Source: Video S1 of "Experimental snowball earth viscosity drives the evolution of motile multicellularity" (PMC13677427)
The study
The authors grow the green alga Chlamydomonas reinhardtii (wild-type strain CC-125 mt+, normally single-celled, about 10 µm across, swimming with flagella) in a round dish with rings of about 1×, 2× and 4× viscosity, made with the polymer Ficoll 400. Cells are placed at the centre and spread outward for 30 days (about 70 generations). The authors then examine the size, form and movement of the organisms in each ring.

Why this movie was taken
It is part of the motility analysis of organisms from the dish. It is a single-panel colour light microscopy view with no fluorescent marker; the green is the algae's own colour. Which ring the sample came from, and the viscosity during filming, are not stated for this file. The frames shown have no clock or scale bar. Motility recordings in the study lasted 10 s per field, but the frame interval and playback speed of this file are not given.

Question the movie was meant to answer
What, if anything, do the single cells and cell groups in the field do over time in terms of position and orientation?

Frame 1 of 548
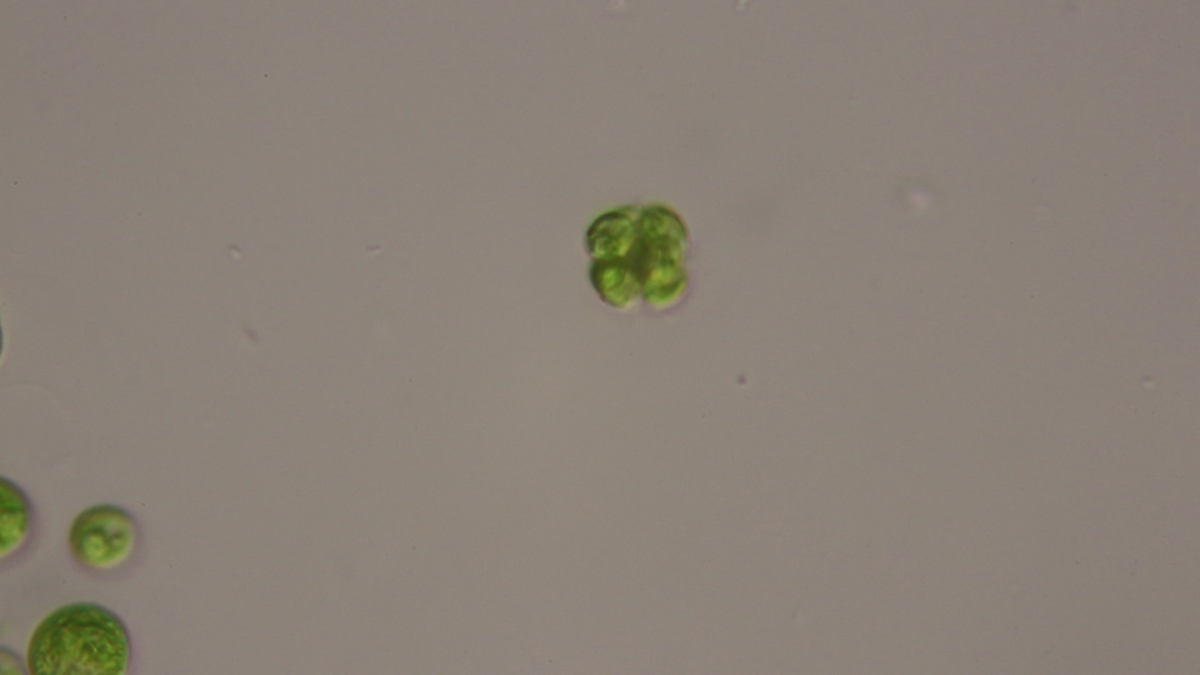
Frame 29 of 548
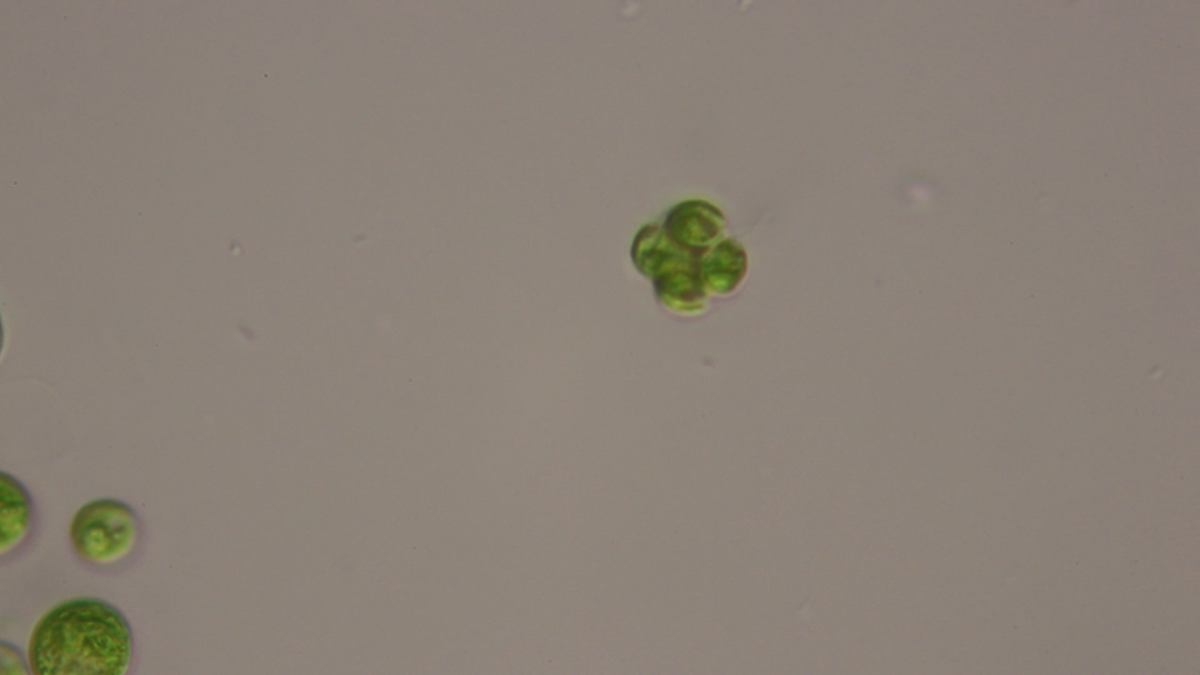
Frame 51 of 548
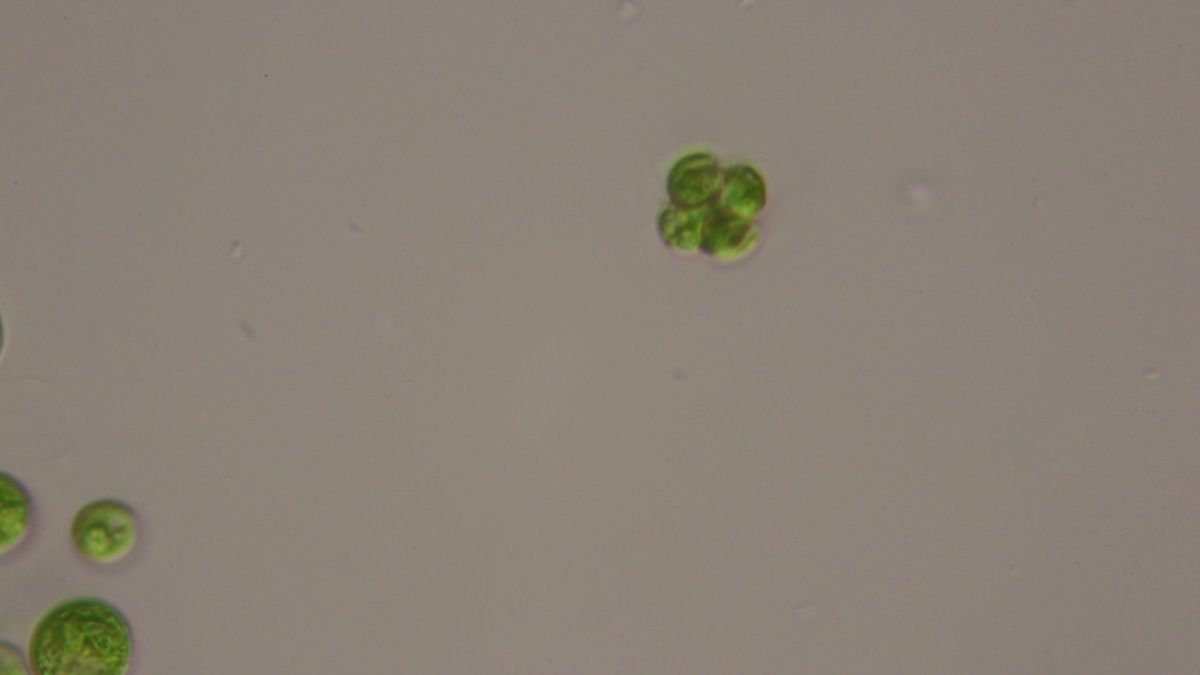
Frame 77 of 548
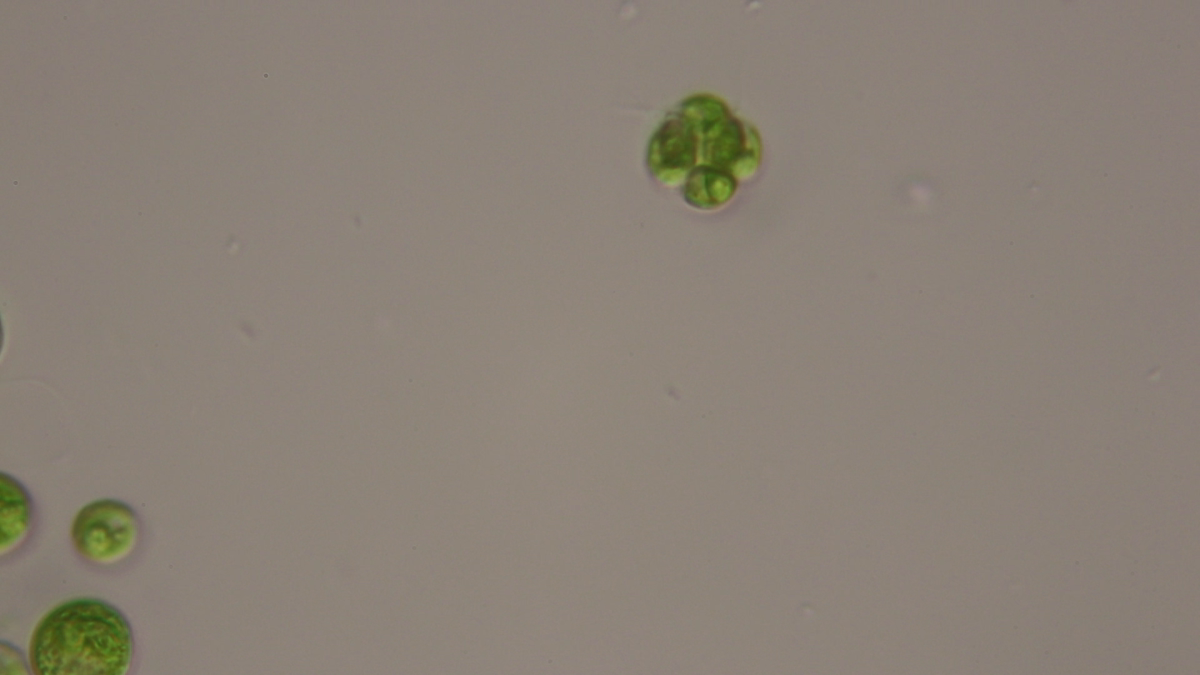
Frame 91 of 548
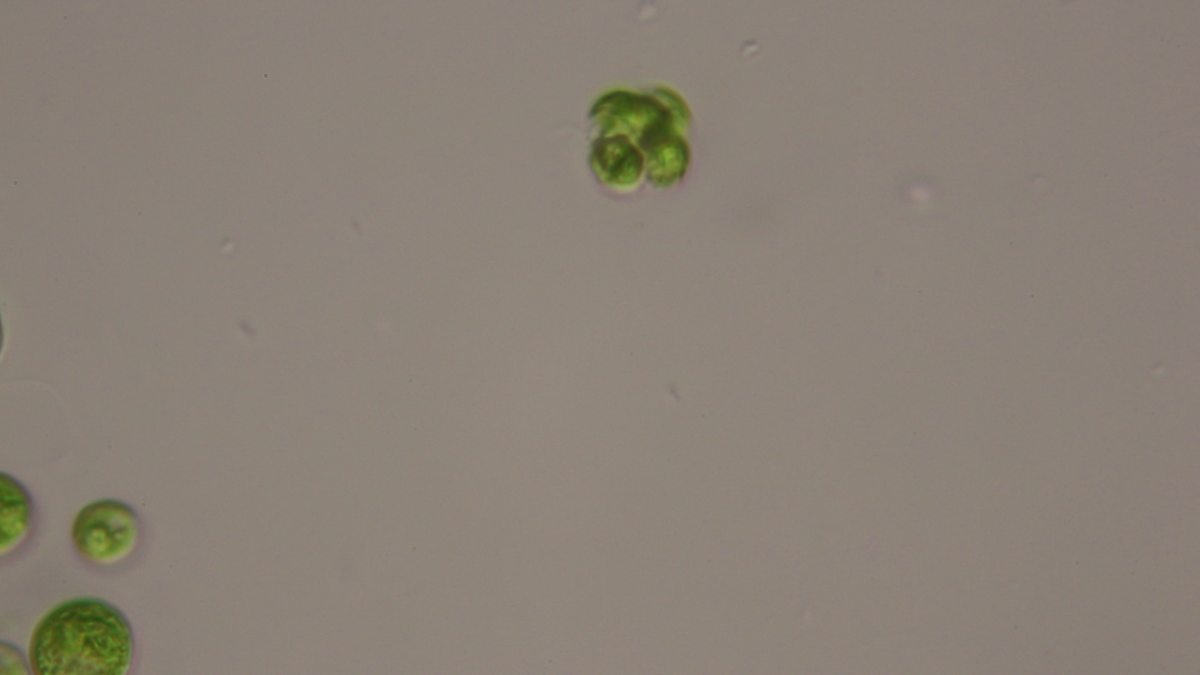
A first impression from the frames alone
A multicelled group propels, steers and rolls as one firm body without shedding a cell. Seen: the group changes position and heading many times and rolls in and out of the plane. The large single cell stays fixed, and most specks move less or in other directions. The same neighbours return in the same order after rolls. Known: CC-125 is normally single-celled, and dividing cells withdraw their flagella and regrow them before hatching. Inference: several cells carry working flagella while still joined. This could be a lasting group or daughters that have not separated. The distance travelled is far larger than the net displacement, which fits uncoordinated thrust.

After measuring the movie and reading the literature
A joined alga group swims as one body
In this clip, one small group of joined Chlamydomonas cells moves and rolls on its own with no cell seen to leave, which is what the source paper made the movie to show; how its flagella share the work is untested.

The clip holds one free group of joined cells, and that group moves by itself. What the clip cannot test comes first: flagellar beating, thrust from each cell, a deflagellated control, single swimmers in the same fluid, or survival through a division.

The group's centre travels about 1290 px on a smoothed path yet ends about 250 px from its start. Its heading persists for roughly ten frames. None of three neighbouring cells follows it, and none of 23 speck tracks moves as much or in the same direction: at most 21 px over 32 frames against 69 px, mean cosine -0.06. Flow, drift and Brownian motion are therefore poor explanations, although speck depth is unknown.

No cell is seen to leave. Area changes as the group rolls, so area alone does not prove this. The cell arrangement returns after rolls: the 15 best separate matches score 0.94-1.00, above the 0.925 limit of mirrored views. But 10 of these 15 come from the last third, when the group rocks about one face, and the typical pair matches no better than a mirrored one. A firmly joined body fits; small flexing is not excluded.

Are several cells flagellated? In 24 evenly spaced frames I see clear filaments in nine, faint ones in two, and two separate attachment places in only two; none appears on the small neighbour in four control frames. Three hand-picked frames agree. An automatic detector failed. Two or more flagellated cells is likely, not proven, and that they supply the thrust is inference.

'Steering' is seen only as turning. 'Uncoordinated thrust' is untested: the wandering path also fits an unbalanced swimmer, as described for Gonium, or surface contact. The group slows from 3.26 to 1.50 px per frame, one case with no known cause. Whether the group is lasting or is unseparated daughters cannot be told here. The other movie shows growth and division of a nearly stationary group and does not test swimming.

The main point is the source paper's own headline: it reports collective motility of four- and eight-celled colonies, cites Video S1 for it, and describes speeds near 15 um/s in Figure 7 (caption only; no figure image could be opened). It notes that motile four-celled division groups are rare in the ancestor, and predation-evolved Chlamydomonas groups are largely immobile. The observation is real and already reported, so I score it low.

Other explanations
(1) Flow, convection or stage drift: against, 0 of 3 neighbours and 0 of 23 specks share the path; speck depth unknown; about 2%. (2) Brownian motion: against, heading persists and specks much smaller than the group move far less; <1%. (3) Unseparated daughters rather than a lasting group: no division or hatching is seen, which does not exclude it; Methods say four-celled division groups occur occasionally but outward flagella enabling motility are rare; about 20%, compatible with the swimming. (4) Loose aggregate: arrangement returns argue against, small flexing not excluded; about 5%. (5) One cell supplies all thrust: 2 of 24 sampled frames with two filament sites argue against only weakly; about 20%. (6) Coordinated against uncoordinated thrust: not separable here.

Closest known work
Nearest: PMC13677427 (source, opened): the same claim with this movie. Left as new: only descriptive detail (turning, rolling, slowing) from one group. PMC5790280 (opened at passages): predation-evolved multicellular C. reinhardtii with active flagella but largely immobile groups; same species, opposite outcome. PMC7616084 (opened at passages): 16-celled Gonium swims on helical paths with steady body spin, explained by unbalanced peripheral flagella; here net in-plane rotation is about -4 degrees of 1352 total, a crude 2D estimate. PMC8547699 (opened at passages): four-celled Tetrabaena swims at about 137 um/s; similar cell number, natural species. PMC11271684 (opened at passages): theory for motile multicells in Snowball Earth seas.

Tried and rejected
First speck tracker mostly followed static dust and was replaced; one attempt ran out of memory. Phase-correlation drift gave meaningless shifts as the group fell in the window; discarded. Automatic filament detector found nothing above its control in 0 of 274 frames because the control was contaminated; replaced by an unblinded eye count in 24 evenly spaced frames, which weakened the 'several cells' claim. Border-touching cells have inflated paths. Typical far-apart views match no better than mirrored ones. Scale and frame rate are absent, so the paper's 15 um/s was not checked. Searches returned no other motile multicellular C. reinhardtii.

